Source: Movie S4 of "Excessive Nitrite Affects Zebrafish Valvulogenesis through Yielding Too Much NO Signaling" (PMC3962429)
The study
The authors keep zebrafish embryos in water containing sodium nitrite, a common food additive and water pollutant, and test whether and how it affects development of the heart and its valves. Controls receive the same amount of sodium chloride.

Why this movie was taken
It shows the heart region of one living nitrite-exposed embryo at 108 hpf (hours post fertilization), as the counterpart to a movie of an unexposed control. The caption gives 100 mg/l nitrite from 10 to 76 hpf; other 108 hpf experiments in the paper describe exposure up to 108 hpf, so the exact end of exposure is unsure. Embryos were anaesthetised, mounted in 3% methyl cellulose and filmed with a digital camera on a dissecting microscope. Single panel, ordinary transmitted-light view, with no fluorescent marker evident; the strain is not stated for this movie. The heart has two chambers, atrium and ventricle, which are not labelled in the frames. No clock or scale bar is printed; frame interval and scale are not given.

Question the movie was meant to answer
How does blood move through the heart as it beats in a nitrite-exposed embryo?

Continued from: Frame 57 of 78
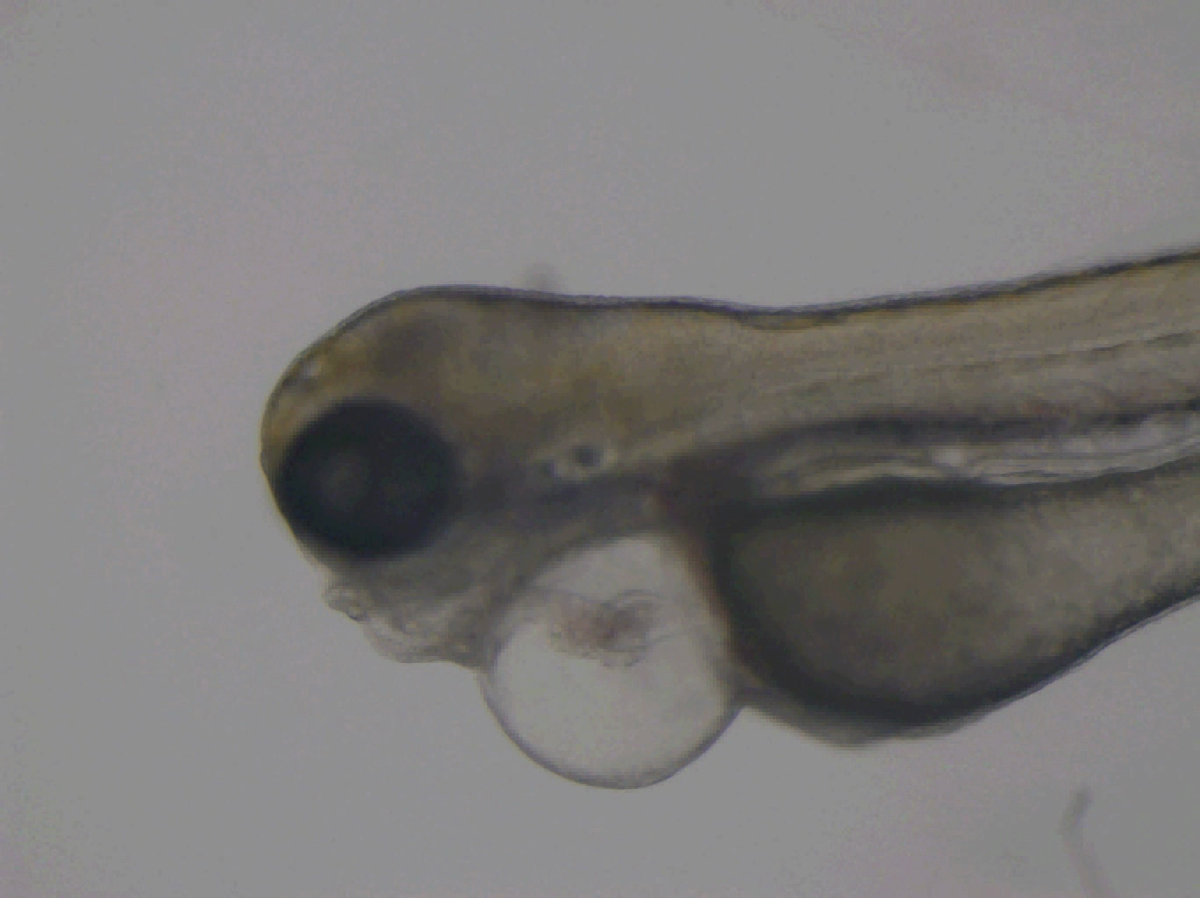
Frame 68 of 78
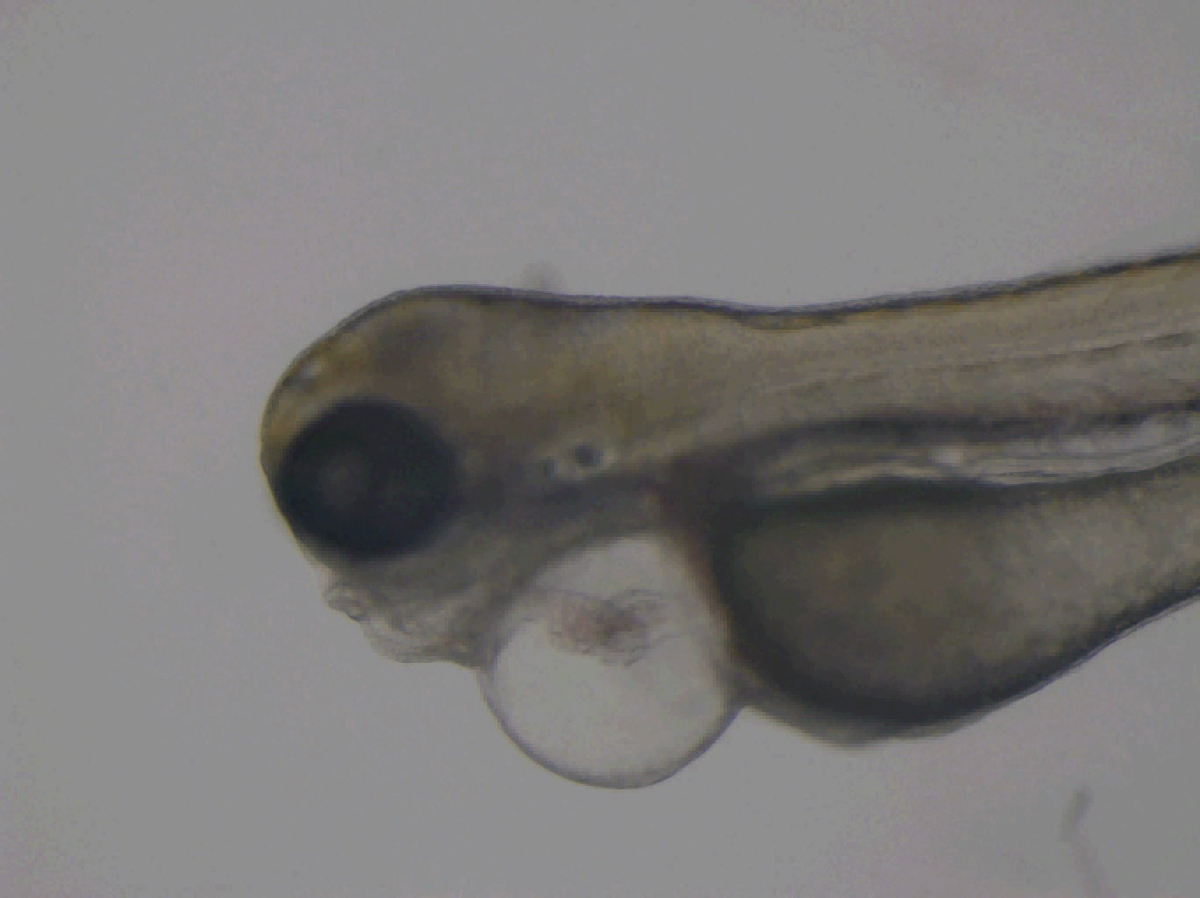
The heart still beats in a repeating cycle without changing state, so its pacemaker and muscle remain active while the congestion persists. In this interval the head-facing part, the presumed ventricle, first reaches its palest phase at frame 59, fills abruptly at frames 60–61 as the yolk-facing loop pales, and then loses blood gradually. By frame 68 it is pale again, with blood gathered at the middle and the near side of the loop. The heart is thus shown just before its next ventricular filling.

This repeats the rocking described earlier, and the ventricle never empties fully. The heart as a whole changes little in its blood content as blood moves inside it, as expected if much of the stroke returns across the atrioventricular canal. A small forward stroke replaced by venous inflow would look alike, because neither the leaflets nor individual blood cells are resolved. The blood at the venous inflow and the swollen pericardial sac are unchanged. The failure therefore probably lies in how much blood each beat moves forward rather than in an absent heartbeat, but whether valves or weak muscle are responsible remains open.

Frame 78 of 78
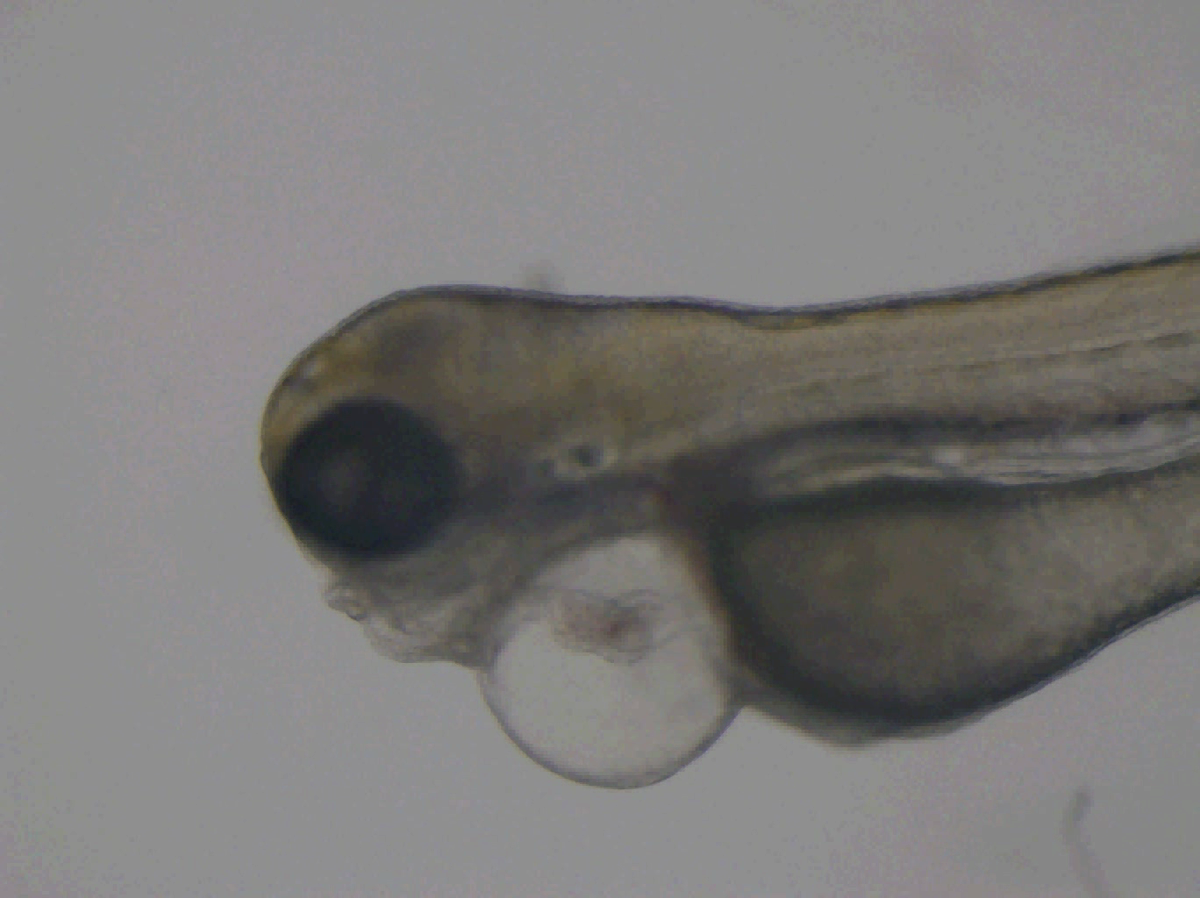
The heart ends the movie still beating in the same pattern. At frames 70–71 blood shifts from the middle into the head-facing part, the presumed ventricle. It then leaves that part gradually and concentrates at the middle again, so that by frame 78 the ventricle is about as pale as at any time in the movie and the middle patch is dense. This last exchange is as large as the earlier ones, so the beat has not weakened over the recording, and the next ventricular filling is simply not yet reached. Like the earlier beats it fits backflow, but atrial refilling from the veins cannot be excluded.

Blood colour is also an imperfect measure of volume here. Nitrite is known from other animals to oxidise haemoglobin to the browner methaemoglobin (PMC5145221), and a shortage of red cells would also make a chamber look pale. The conclusion that each beat probably moves too little blood forward therefore remains an inference, supported by the blood left in the ventricle at its palest, the lack of a visible venous stream and the blood that persists at the venous inflow. The unchanged pericardial swelling shows no recovery. Faulty valves, weak muscle, or both could produce this state.

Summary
The embryo's heart is an atrium and ventricle in series, which should move venous blood one way toward the pharyngeal arches. Here it hangs small and thin-walled inside a fluid-swollen pericardial sac, yet it beats fairly regularly throughout frames 1–78. Blood shifts abruptly from the middle of the heart into the head-facing part, the presumed ventricle, eight times, near frames 5, 14, 23, 33, 42, 52, 60 and 70, so one cycle takes about 9.4 frames. Real time is unknown.

Each shift takes one or two frames and fits atrial contraction. Over the next seven or so frames the presumed ventricle pales while the middle refills. Three to five frames after each filling, the head end of the heart darkens briefly, possibly a small stroke into the outflow tract. The last beat exchanges as much blood as the earlier ones, and pericardial swelling and blood at the venous inflow persist unchanged.

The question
Partly answered. Blood rocks between the middle of the heart and the presumed ventricle: as one pales the other darkens, while the heart as a whole changes little. The ventricle loses only about a quarter of its darkness and never empties fully. In the unexposed control, a stream of blood visibly reaches the heart from the venous side in each beat, crosses it as a bolus, and leaves the ventricle almost clear. The nitrite-exposed embryo shows no such stream.

Net forward movement is therefore probably small, and backflow across the atrioventricular canal is the likeliest source of the returning blood. It is not proved: venous filling of the atrium could also darken the middle, and the head-end darkening may be a small forward stroke or wall movement. Leaflets and single blood cells are unresolved, chamber identities are presumed, and one embryo per condition cannot show that nitrite caused the difference.

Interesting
1. The heart fills its presumed ventricle abruptly and loses that blood slowly, at near-regular intervals. Its cycle is longer than the control's, about 9.4 frames against 7.3, if both were filmed at the same rate. In other work, slowing the early heart reduced reversing flow in the canal and stopped valve leaflets forming (PMC2773122), so slow beating could be a cause of valve failure as well as a consequence of exposure. I am sure of the rhythm, unsure of the cause. Following heart rate, *klf2a* expression and valve shape from 36 hpf, with and without warming to restore the rate, would test this.

2. The heart holds only faint blood while a darker pool persists at the venous inflow. Blood may be held back upstream, but few red cells or methaemoglobin could also make the heart look pale. The contrast is clear, its meaning uncertain. Red-cell counts, methaemoglobin measurement and tracking of a red-cell reporter through the inflow would test this.

3. The lower jaw looks short and no swim bladder can be made out, whereas one probably can in the control; the control also keeps a large yolk, so yolk size is not evidence of delay. Nitrite may act on several organs, or poor circulation may. Larval fish normally swim to the surface to fill the swim bladder (PMC10281257), and the study's larvae did not swim after exposure, so lost movement could explain the lack of inflation. I am moderately sure of the appearance. Cartilage staining and comparison with embryos whose hearts are silenced genetically without nitrite would help separate these.

